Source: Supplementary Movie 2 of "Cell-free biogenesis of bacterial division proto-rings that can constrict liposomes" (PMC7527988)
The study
The authors put E. coli division proteins inside liposomes (lipid vesicles, about 1 to over 15 µm across) together with PUREfrex 2.0, a cell-free gene expression system, and test how the proteins organise at the membrane. There are no living cells.

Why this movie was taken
It belongs to the liposome experiments with FtsZ, a tubulin-related protein that polymerises, and FtsA, an actin homolog that anchors FtsZ to membranes. FtsA is made inside the liposomes from the ftsAopt DNA template; purified FtsZ-A647 is supplied at 3 µM. ZapA and Ficoll70 are not included. Liposomes are tethered to the chamber floor and imaged by laser scanning confocal microscopy at 37 °C. One two-colour panel follows an opening text card: green, membrane dye (Texas Red lipid, shown in green); magenta, FtsZ-A647. Scale bar 10 µm. The frame interval and time after the start of expression are not given; stills in the paper's related figure are 120 s and then 96 s apart.

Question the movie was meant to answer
Where is FtsZ relative to the liposome membranes, and do its distribution and the membrane shapes change over time?

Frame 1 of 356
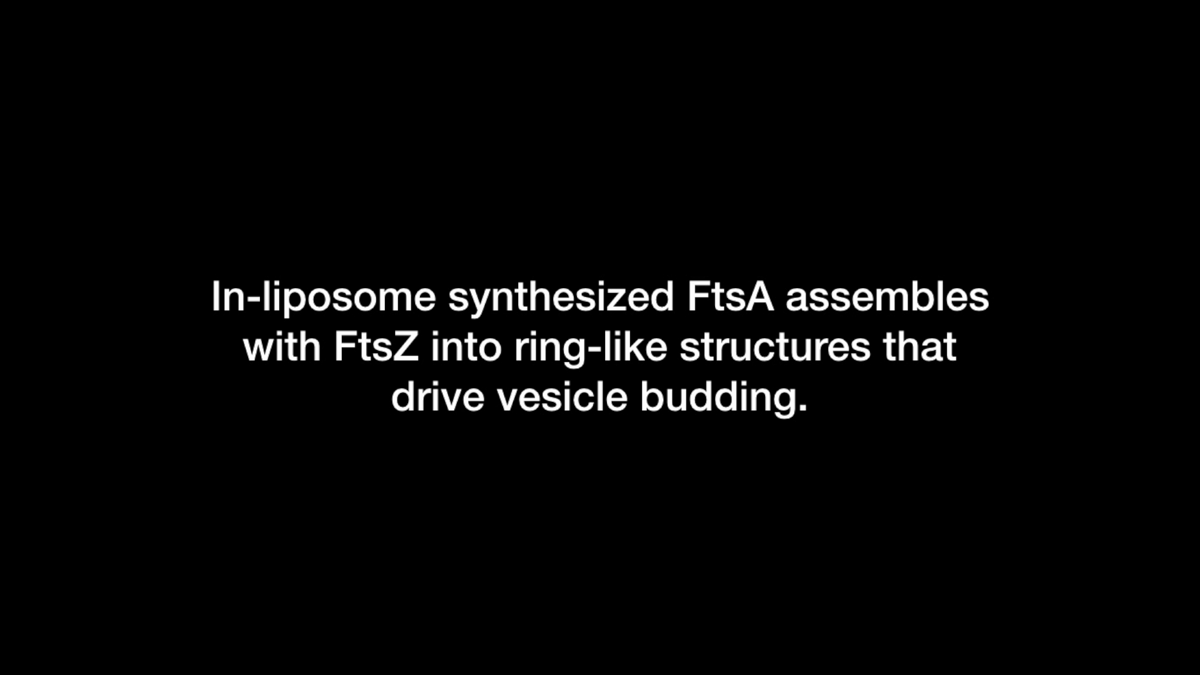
The system is a stripped-down version of the bacterial division machinery, sealed inside lipid vesicles. Encapsulated ribosomes and enzymes transcribe and translate the ftsA template, so each liposome has to make its own membrane anchor. Purified FtsZ-A647 is there from the start. From other work, FtsZ bound to GTP polymerises into dynamic protofilaments that turn over by GTP hydrolysis but cannot bind lipid themselves. FtsA, which binds ATP, inserts an amphipathic helix into the bilayer and grips FtsZ's C-terminal tail. In E. coli the two help build the Z-ring at midcell, which organises cell-wall synthesis; how much force the filaments themselves exert is debated.

A liposome has no wall, no Min system and, here, no ZapA or crowder, so the experiment asks whether FtsA and FtsZ alone can organise on a membrane and deform it. FtsZ-A647 moving from lumen to membrane would report that working FtsA has been made, while the Texas Red lipid would reveal necks or buds.

No vesicle is visible yet: this frame is only a text card, which says that FtsA and FtsZ form ring-like structures that drive budding. That is the authors' conclusion, still to be tested against the images, and the starting state of protein and membrane remains unknown.

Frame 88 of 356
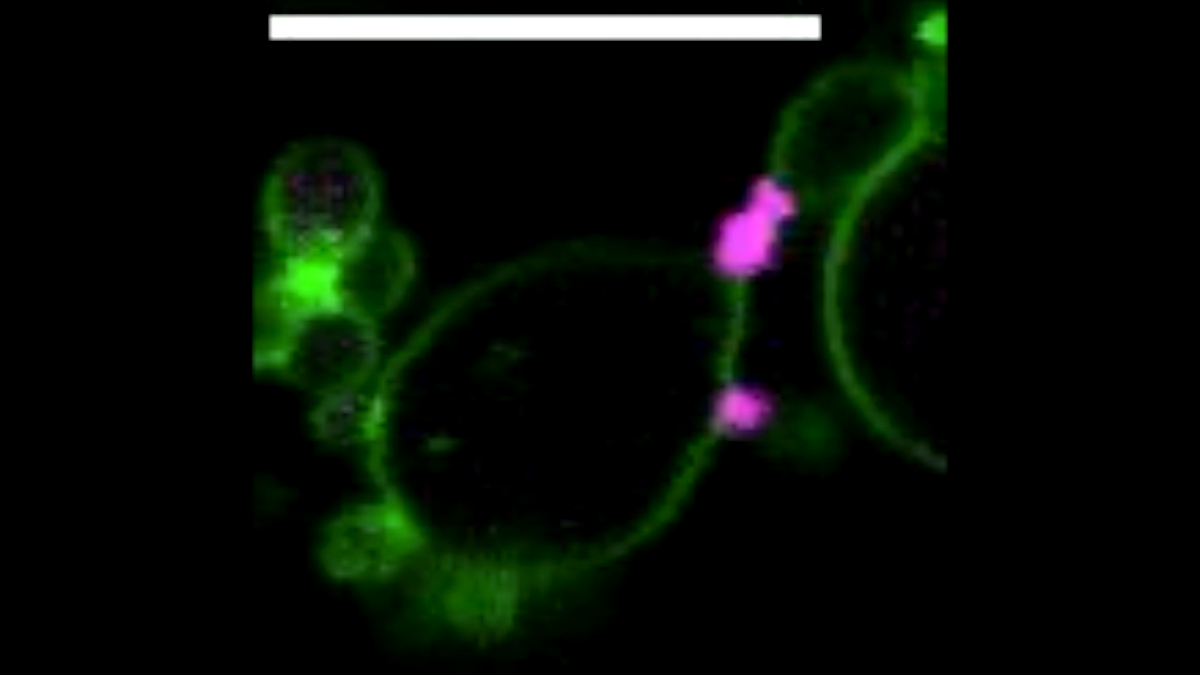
In the central liposome, about 6–7 µm across, FtsZ has already assembled at the membrane, and only in a few places. FtsZ-A647 is packed into a bright two-lobed patch and a smaller one about 3 µm away on the same flank, while the lumen is nearly dark. Since FtsZ cannot bind lipid itself, this implies that working FtsA was made; filament bundling and shared anchors probably drew the pool into clusters.

The patches seem to bulge beyond the vesicle's contour. The membrane makes a corner at the larger one, which bridges to a smaller vesicle, and runs nearly straight between the two. FtsZ may therefore fill small buds or necks, but it could also have collected where vesicles touch, and one optical section cannot show continuity or a ring. The large neighbour shows almost no FtsZ, and some small vesicles only a faint luminal haze, probably because encapsulation and expression vary. This first image of the vesicles cannot yet show whether FtsZ caused these shapes.

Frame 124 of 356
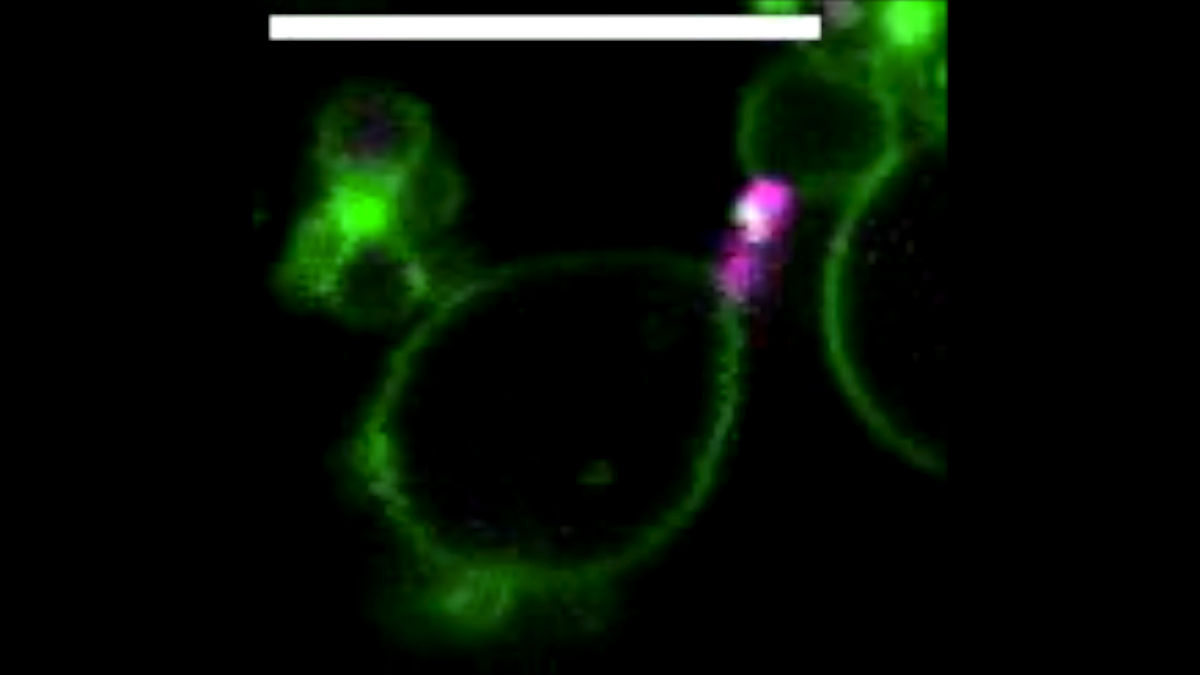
FtsZ on the central liposome gathers into one elongated assembly between that vesicle and its small neighbour. In a single step the two-lobed patch lengthens from about 2 to nearly 3 µm and gains a lobe at its base, while the second patch disappears. The summed FtsZ signal is almost the same before and after, so the two probably merged, perhaps as linked filaments or small buds sliding along the fluid bilayer. That would need some 3 µm of travel between two images, and the hazy vesicle beside the second patch vanished with it, so loss from the optical section, offset by more of the rod turning into it, is not excluded.

The flank loses its straight, pinned stretch in the same step and the liposome becomes a teardrop tapering toward the rod, suggesting that the FtsZ-bearing structure holds the membrane locally. Because the rod lies mostly outside the main contour, a narrow protrusion or chain of buds now fits better than a flat patch.

FtsZ finally dims, most strongly near the base; one image cannot separate disassembly from tilting out of focus. A dye-bright spot covers the outer lobe in that image alone. Small dye-rich particles also drift elsewhere, so it is weak evidence for membrane inside the lobe. No separation is visible.

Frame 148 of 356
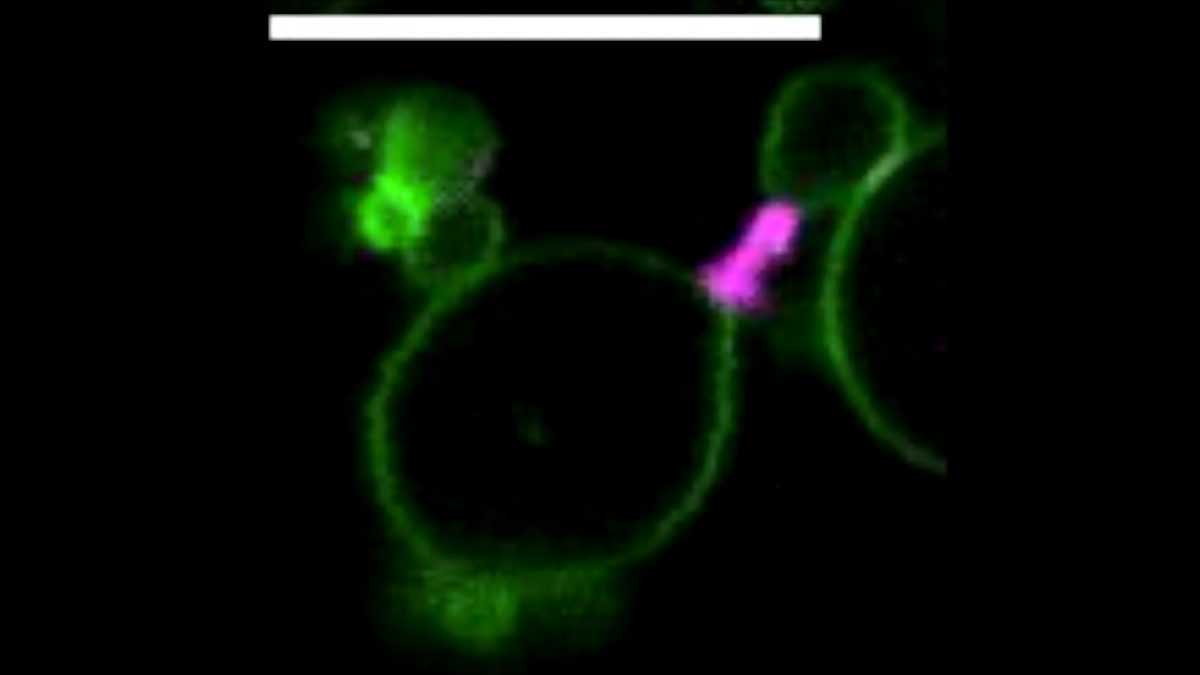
The FtsZ assembly persists as a flexible structure rooted at one point on the central liposome, and its shape changes without clear growth. FtsZ nearly disappears from the base, leaving a compact outer lobe with a fainter side lobe, then returns brightly. The assembly becomes forked and ends as a dumbbell about 2.3 µm long. Such quick recovery favours tilting through the optical section over disassembly, although FtsZ exchange could contribute.

The outer end swings while the base stays at the liposome's shoulder, as expected for a tethered protrusion or bud chain moved by thermal motion. The basal lobe now straddles the membrane contour, so FtsZ could line a neck there, but no ring or lumen is resolved. The dye-bright spot on the outer lobe is gone, as expected if it was a passing particle.

The liposome alternates between tapered and rounder outlines, suggesting a soft, fluctuating membrane rather than progressive constriction. The small neighbour shifts and again abuts the tip, so bridging remains possible. A small FtsZ focus also appears briefly among the dye-rich vesicles beyond that neighbour, so FtsZ is not confined to the central liposome. No bud is seen to separate.

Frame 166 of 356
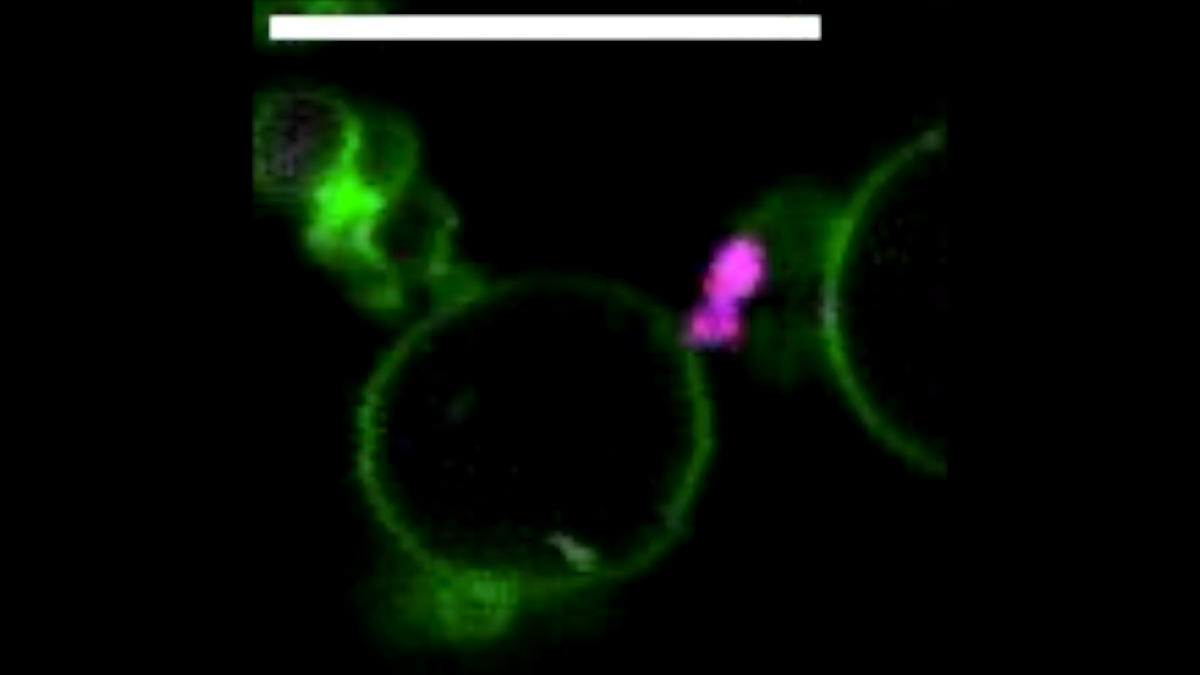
The FtsZ assembly stays attached to the central liposome, and its tip stays close to the small neighbour even though that vesicle leaves focus. The liposome drifts by roughly 0.5 µm and the assembly moves with it by somewhat less than 1 µm, keeping its lobed form about 2 µm long. The neighbour blurs into an out-of-focus haze early on, but the haze remains beside the tip. The base therefore belongs to the central liposome, while a bridge to the neighbour remains possible. The large liposome beyond does not move, so this is motion within the vesicle group rather than of the stage.

The assembly pivots at its base, stays bright through most of the interval, then becomes an outer lobe joined through a dimmer waist to a weakened basal lobe. This could be two FtsZ-lined buds separated by a narrow neck, or the base tilting out of the section again; no membrane constriction is resolved. A second dye-bearing haze lies beside the base, against the large liposome, probably another out-of-focus vesicle.

On the opposite flank, dye-rich vesicles touch the liposome and rearrange without gathering FtsZ, so contact alone does not recruit it. The liposome becomes rounder and slightly smaller in profile, which could reflect a shifted optical section, and nothing separates.

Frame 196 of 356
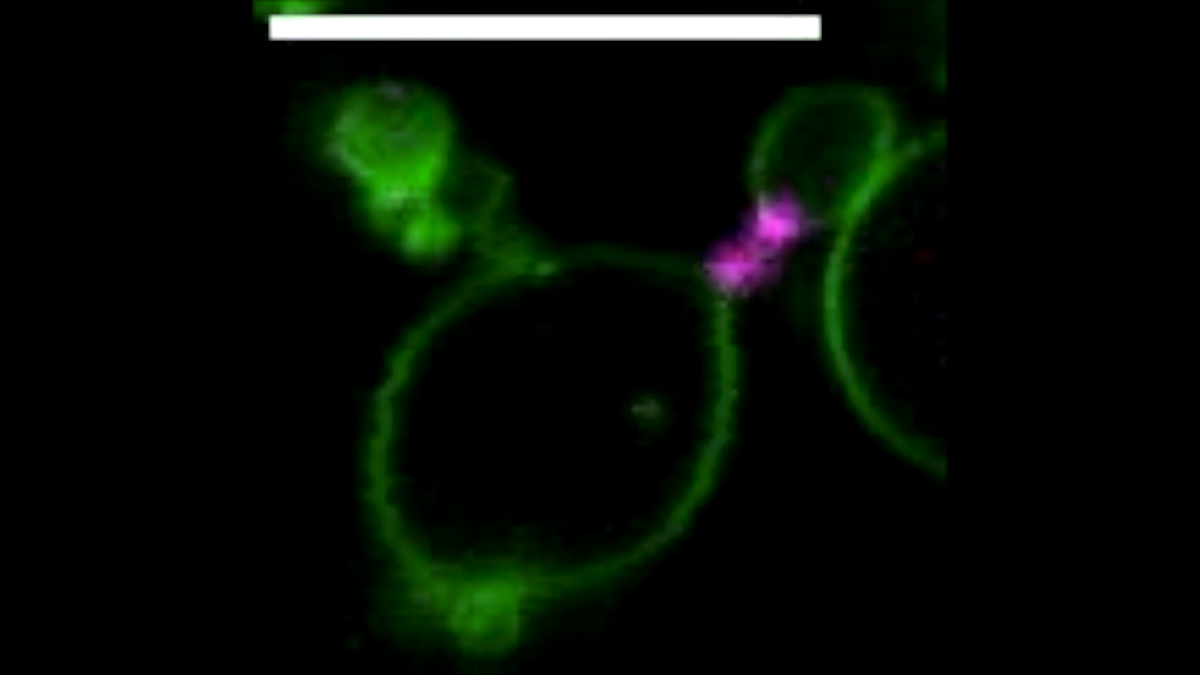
The FtsZ assembly stays rooted in the central liposome, whose membrane is repeatedly drawn to a point at its base. The liposome goes from nearly round to a teardrop, partly relaxes, then tapers again, while the assembly keeps a length of roughly 2 µm and mostly keeps its lobes. This fits a soft, low-tension membrane under intermittent pull better than steady constriction by growing filaments.

The taper is strongest in the two images where the small neighbour is in focus at the assembly's tip, so that vesicle may transmit the pull. A second corner at the FtsZ-poor vesicle cluster shows that FtsZ need not accumulate for contact to bend this membrane.

The haze beside the base briefly sharpens into a rimmed vesicle of about 1.6 µm, which lies against the basal lobe and the large liposome. The assembly could therefore join more than two compartments. In the same image the basal lobe has a small dim centre, a first hint that FtsZ may coat a hollow structure.

A dye-bright spot overlaps FtsZ twice near the base, once as a thin streak, and similar specks lie just beside the assembly in neighbouring images. It is more likely a mobile dye-rich particle than the bilayer of a neck. No narrowing or separation is resolved.

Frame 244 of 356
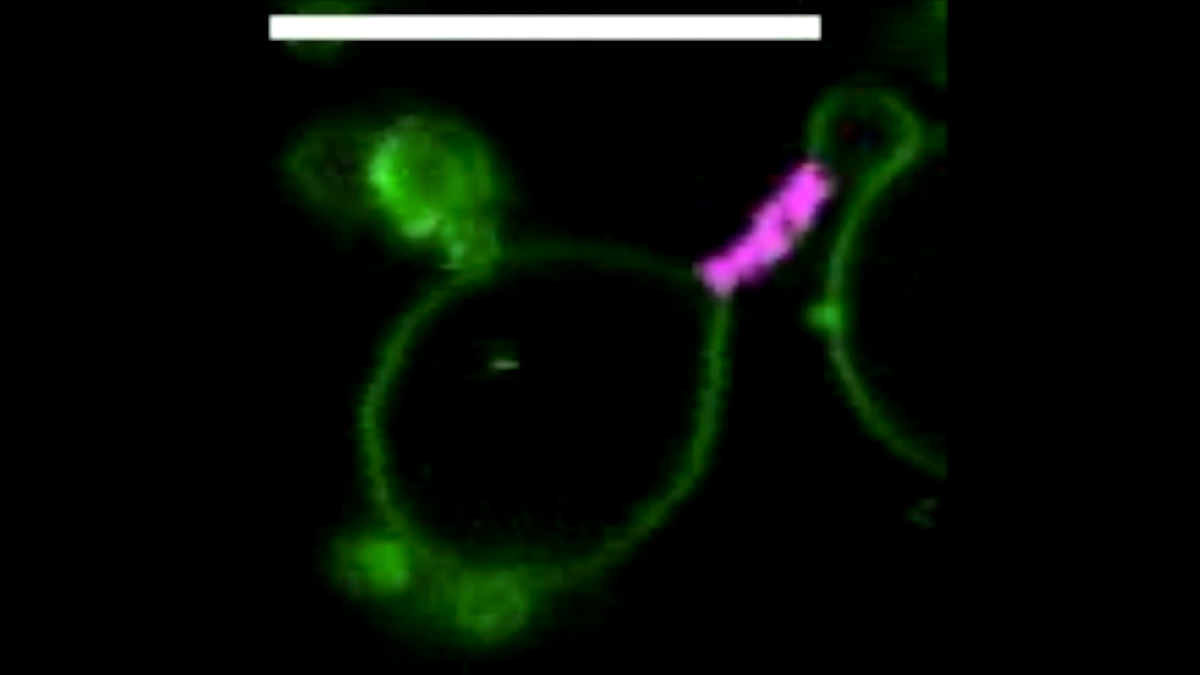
FtsZ now forms one nearly continuous rod from the central liposome to the edge of its small neighbour, rather than separate lobes. Its visible length jumps from about 2 to 3 µm early on, reaches about 3.6 µm, then shortens to about 3 µm. The lumen holds little visible free FtsZ, so rapid polymer growth is a weak explanation; the structure has probably rotated into the optical section and perhaps been stretched. Earlier lengths near 2 µm were then probably partial views.

The base remains at the liposome's point and the tip beside the neighbour, even when that vesicle blurs, which strengthens the bridging interpretation. The liposome is tapered in most images but relaxes once early on, so pull along the rod is frequent rather than constant. An FtsZ-coated membrane tube now fits better than a row of separate buds, although a filament bundle remains possible. FtsZ briefly weakens at the base, where faint membrane dye appears, then returns. Small dim spots appear along the rod's axis in several images but are too shallow to establish a hollow interior. No ring, progressive narrowing or separation is resolved.

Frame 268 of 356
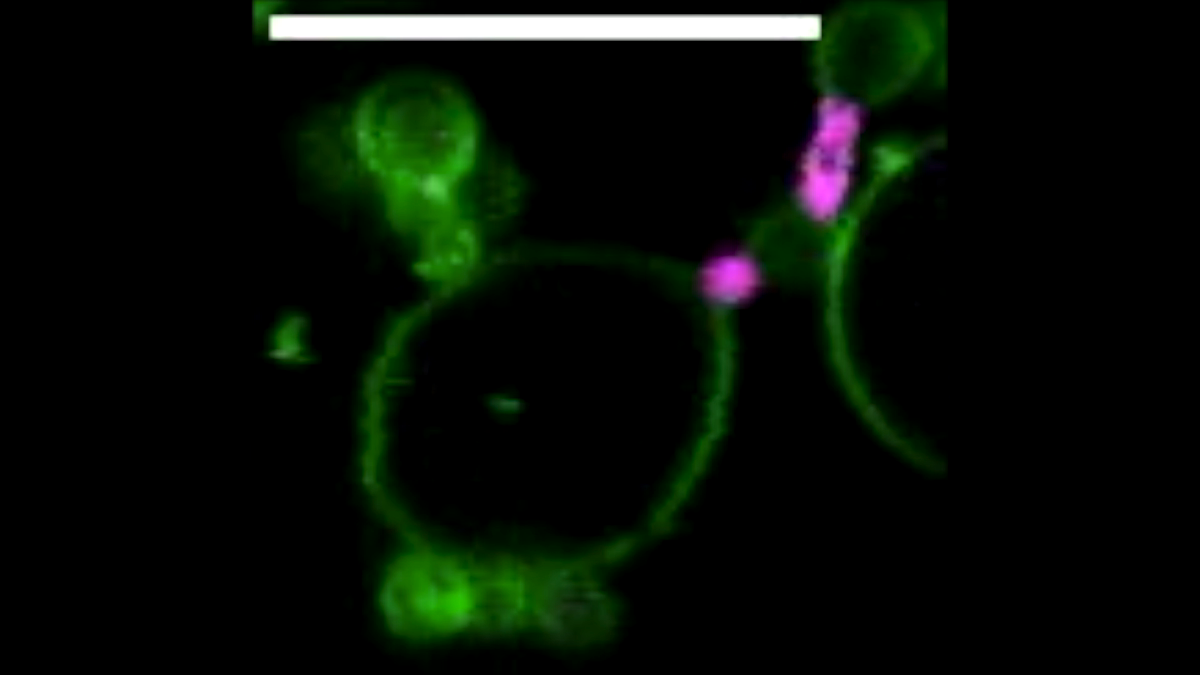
The single FtsZ rod has divided into two assemblies: a compact one of about 1 µm on the central liposome and an elongated one of about 2 µm on the small neighbour. The split is abrupt. The rod still spans both vesicles early on, then a gap is present in the next image and persists as the neighbour moves away. FtsZ signal dips by about a quarter at the split, mostly in the inner piece, and returns close to its earlier total, so FtsZ was more likely redistributed or parted than dissolved.

Faint membrane dye fills the gap in a hazy body of about 1.3 µm, first visible in the same image as the gap. This could be an FtsZ-poor swelling between two FtsZ-coated necks. It could also be a separate vesicle turning into view, since one of similar size lay beside the base earlier. If it is continuous, a bud chain now fits better than the uniform tube I favoured. The outer piece stays with the neighbour, strengthening the attachment there, and shows a waist and a small dim centre, hinting at a hollow coat.

The central liposome becomes rounder just after the split, as expected if pull along the rod eased, but partly tapers again by the end. Whether membrane was cut cannot be told.

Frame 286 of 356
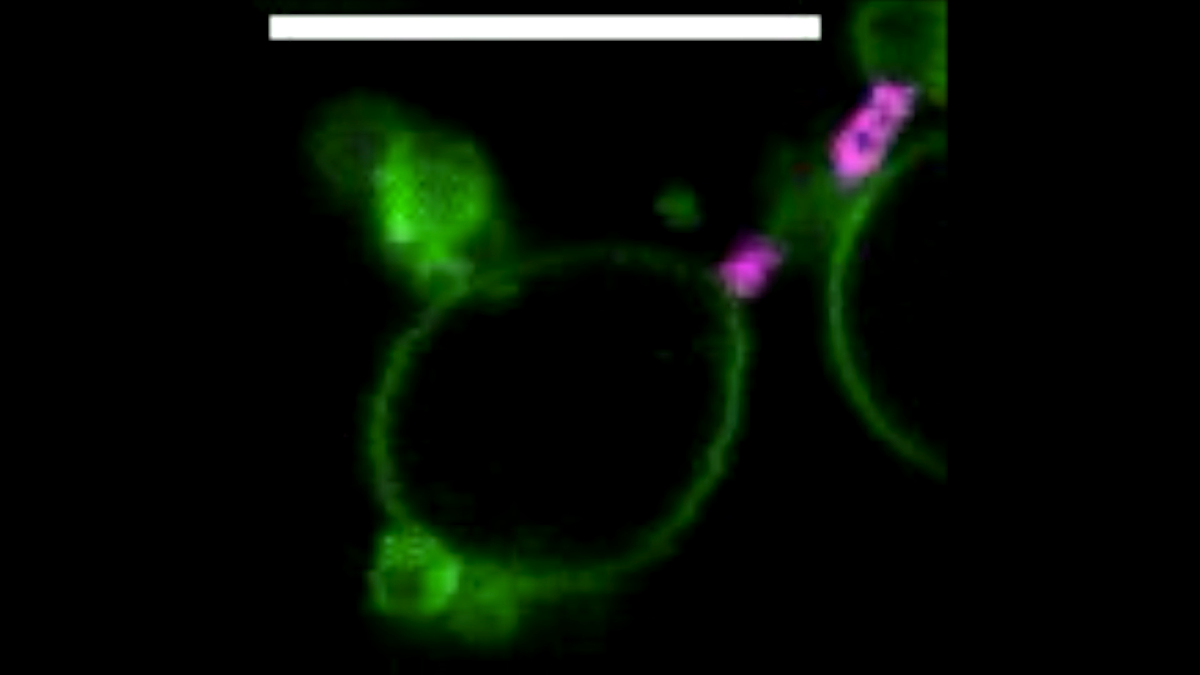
The FtsZ in the outer assembly looks more like a coat around a hollow core than a solid filament bundle. Early in the interval, FtsZ surrounds a dim centre of up to about 0.5 µm, making the clearest ring-like profile so far, about 1 µm across. The centre then nearly fills in and is visible again at the end, as would happen if a coated bud or tube tilted through the section, though saturated signal could exaggerate the hole. A dim band divides this lobe from a smaller one beside the neighbour, then closes, so the chain is not progressively pinching off.

The dye-bearing body persists between the two FtsZ assemblies as they shift, and briefly shows a faint rim. This favours an FtsZ-poor swelling linking two coated segments, but an adhering vesicle remains possible. FtsZ on the central liposome ends dimmer and slightly elongated, probably through reorientation. The liposome stays tapered toward that FtsZ throughout, as expected if the link is still under some pull, and no separation is resolved.

